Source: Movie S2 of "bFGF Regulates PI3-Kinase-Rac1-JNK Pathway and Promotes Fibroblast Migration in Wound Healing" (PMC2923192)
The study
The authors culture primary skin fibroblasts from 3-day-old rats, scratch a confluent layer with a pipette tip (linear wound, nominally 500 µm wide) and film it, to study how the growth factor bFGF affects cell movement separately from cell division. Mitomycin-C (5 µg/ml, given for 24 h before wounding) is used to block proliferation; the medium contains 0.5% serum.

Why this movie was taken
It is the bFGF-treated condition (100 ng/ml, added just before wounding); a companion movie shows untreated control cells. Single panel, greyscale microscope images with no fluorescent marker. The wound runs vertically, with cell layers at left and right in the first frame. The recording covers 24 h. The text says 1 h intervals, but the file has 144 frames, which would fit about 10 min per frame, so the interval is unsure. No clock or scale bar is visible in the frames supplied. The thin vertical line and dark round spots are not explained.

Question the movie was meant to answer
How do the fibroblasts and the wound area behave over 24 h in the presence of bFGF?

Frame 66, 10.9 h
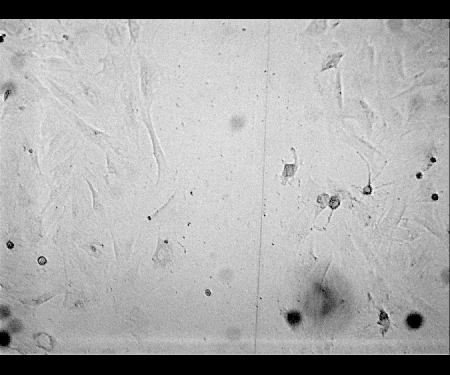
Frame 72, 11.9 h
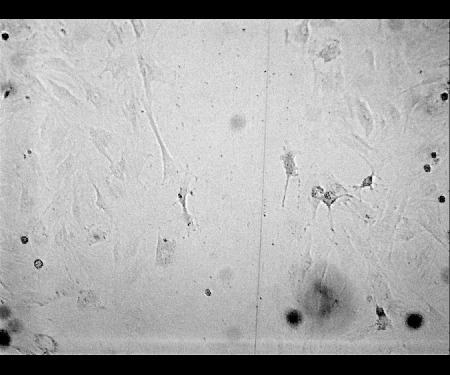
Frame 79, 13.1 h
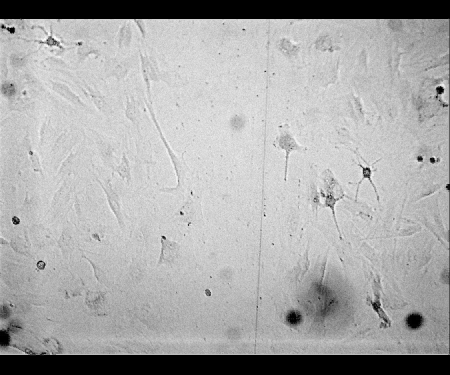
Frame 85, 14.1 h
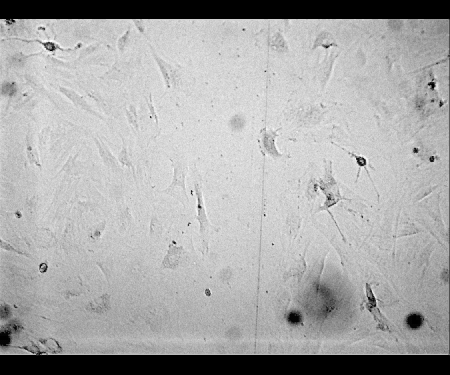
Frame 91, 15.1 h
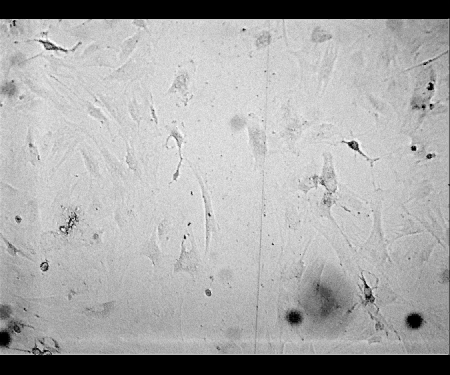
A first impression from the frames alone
Thin arms grow from a collapsed body, which questions contraction as the only cause of the star shape. Seen: at 12.3 h the lower arms are short; by 12.9-13.1 h two long curved arms are present, although the body has moved little. Retraction fibres should be left behind by a withdrawing edge and should not lengthen greatly around a nearly stationary body. Established knowledge: raised cAMP or reduced Rho/ROCK activity can give fibroblasts an arborised shape with microtubule-rich processes. Inference: some star cells may be in a low-Rho, neurite-like state, opposite to the RhoA-myosin burst suggested in the summary. A strong initial contraction followed by low Rho is also possible.

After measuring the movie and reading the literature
Shrunken star-shaped skin cells can grow new arms
In two of six shrunken, star-shaped skin cells examined, one with and one without added growth factor, a thin arm lengthened or reappeared outward after the cell had shrunk, so at least some arms are not simply threads left behind by shrinking; the cause was not tested.

The movie cannot test the proposed cause. It has no RhoA, tubulin or myosin signal, so 'low Rho' remains inference.

What can be tested is whether arms appear after collapse. The flagged fibroblast shrinks between frames 46 and 50 into a dark body with radiating threads; those first threads look like retraction fibres. About four hours later, the middle of its lower-right arm path goes from background (3.2, 2.6 at frames 71-72) to 13, 19 and 23 in frames 73-75. Two thousand background lines give a 99% level of 13.8 and a maximum of 19.4. The arm is real and new to view; focus and drift are steady.

Three results narrow the claim. The body is still only at frame 73, where the arm sits between the 95% and 99% levels; by frame 74 the body has jumped 6 px. The arm lies within 3-5 px of ground the body covered at frames 60-65, so an invisible old fibre may have refilled. The left arm shows faint earlier beads and is not established as new. Also, the arm is already near full reach at frame 74, so the 12.3-13.1 h change is mostly thickening, and after frame 81 the lengthening is mainly an anchored tail being drawn out.

The no-bFGF control gives the cleaner case. One cell collapses at frames 70-72, keeps a fluctuating stub, then advances beyond it: contrast there is near background to frame 98, apart from one excursion at frame 86, then 15 at frame 100 and 33 at frame 104, with about 5 px of body movement.

In all, 2 of 6 stars examined show measured outward extension, one is suggestive by eye, and three show no clear outgrowth; in one of those, in the control, the arms shorten. So contraction leaving threads is not the whole story in two cells. It may be in others.

The source paper reports the shape after RhoA knock-down: 'round with prominent dendritic processes', and Fig. 4I resembles these stars. RhoA inactivation gives a similar shape in LNCaP cells. Against a simple low-Rho reading, bulk RhoA-GTP rises early after bFGF and RhoA can be active in fibroblast protrusions. Mitomycin stress is not excluded, although 5 ug/ml did not reduce cell number.

Verdict: observation partly confirmed, the retraction-fibre objection partly supported, mechanism undecided. What is left as new is small: arm extension after collapse in 2 of 6 unmanipulated stars, one without bFGF. A RhoA sensor with tubulin label at one-minute intervals would decide.

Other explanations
(a) Pure retraction fibres: explain the collapse frames and f81-90 tail; against, f73 appearance and control tip advance. As the sole cause in these two cells 0.15; may hold for the 3 of 6 without clear outgrowth.
(b) Refilling of existing thin fibres: for, previously covered ground and left-arm beads; against, right segment at background f71-72. 0.4 for the flagged right arm, higher for the left.
(c) Focus, drift or compression: against, A check and background lines in A check. 0.03.
(d) Stress from 24 h mitomycin-C and low serum: for, dark refractile cells in both movies; against, cell number is unchanged at 5 ug/ml and falls only at 10 (Fig. 1), the flagged cell migrates on and the upper-left star re-spreads by about f100. 0.15 as contributor.
(e) Non-fibroblast dendritic cell in the primary culture: against, flagged cell appears by collapse at f46-48 where only flat, faint cell area was seen; identity unmarked. 0.07.
(f) High RhoA throughout: for, bulk RhoA-GTP up about 6-7-fold at 15-60 min, and RhoA can be active in protrusions; against, RhoA siRNA yields star shape. 0.2; undecided.

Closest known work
PMC2923192 (source, opened; nearest): same cell type and assay, RhoA knock-down gives the shape. Differs: still image, siRNA, no arm growth over time.
PMC3510439 (opened): LNCaP cells; cAMP/PKA inactivates RhoA, giving rounded bodies with dendrite-like processes within 1 h. Differs: epithelial cancer line, drug-induced.
PMC4766498 (opened): REF52 rat fibroblasts; ROCK inhibitor triggers protrusion, washout retraction; RhoA also reported active in protrusions. Differs: broad edges, not stars.
PMC4493509 (opened): dendritic corneal keratocytes lack stress fibres; FGF2 on stiff matrix promotes spreading and stress fibres. Differs: corneal cells, collagen.
PMC10881163 (search abstract only, not opened): fibroblasts migrate with irregular, abrupt retractions.
Left as new: only that 2 of 6 unmanipulated star-shaped cells, one without bFGF, extend an arm after collapse.

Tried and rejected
Row-wise ridge kymographs: weak for thin arms, timing only. Least-cost paths to fixed tips: a path exists even without an arm, so only strength was used (off-cell target mean 2.0-4.5, right arm 7.0-9.1 at f75-81; left arm only 4.0-6.0, overlapping the off-cell range at its low end). First background lines crossed a drifting dark particle (95%/99% 9.7/46); replaced by particle-free lines. Automated control-arm tip flickers when the arm detaches in the mask, e.g. f101, f107; replaced by the fixed-segment trace. The old control stub fluctuates (3.6-18 over f74-96), so only the segment beyond it is used. Other stars were judged by eye, not measured. First ridge script failed. Searches for re-spreading along retraction fibres and for C3-treated fibroblasts gave no direct match; absence from these searches is not proof of absence.

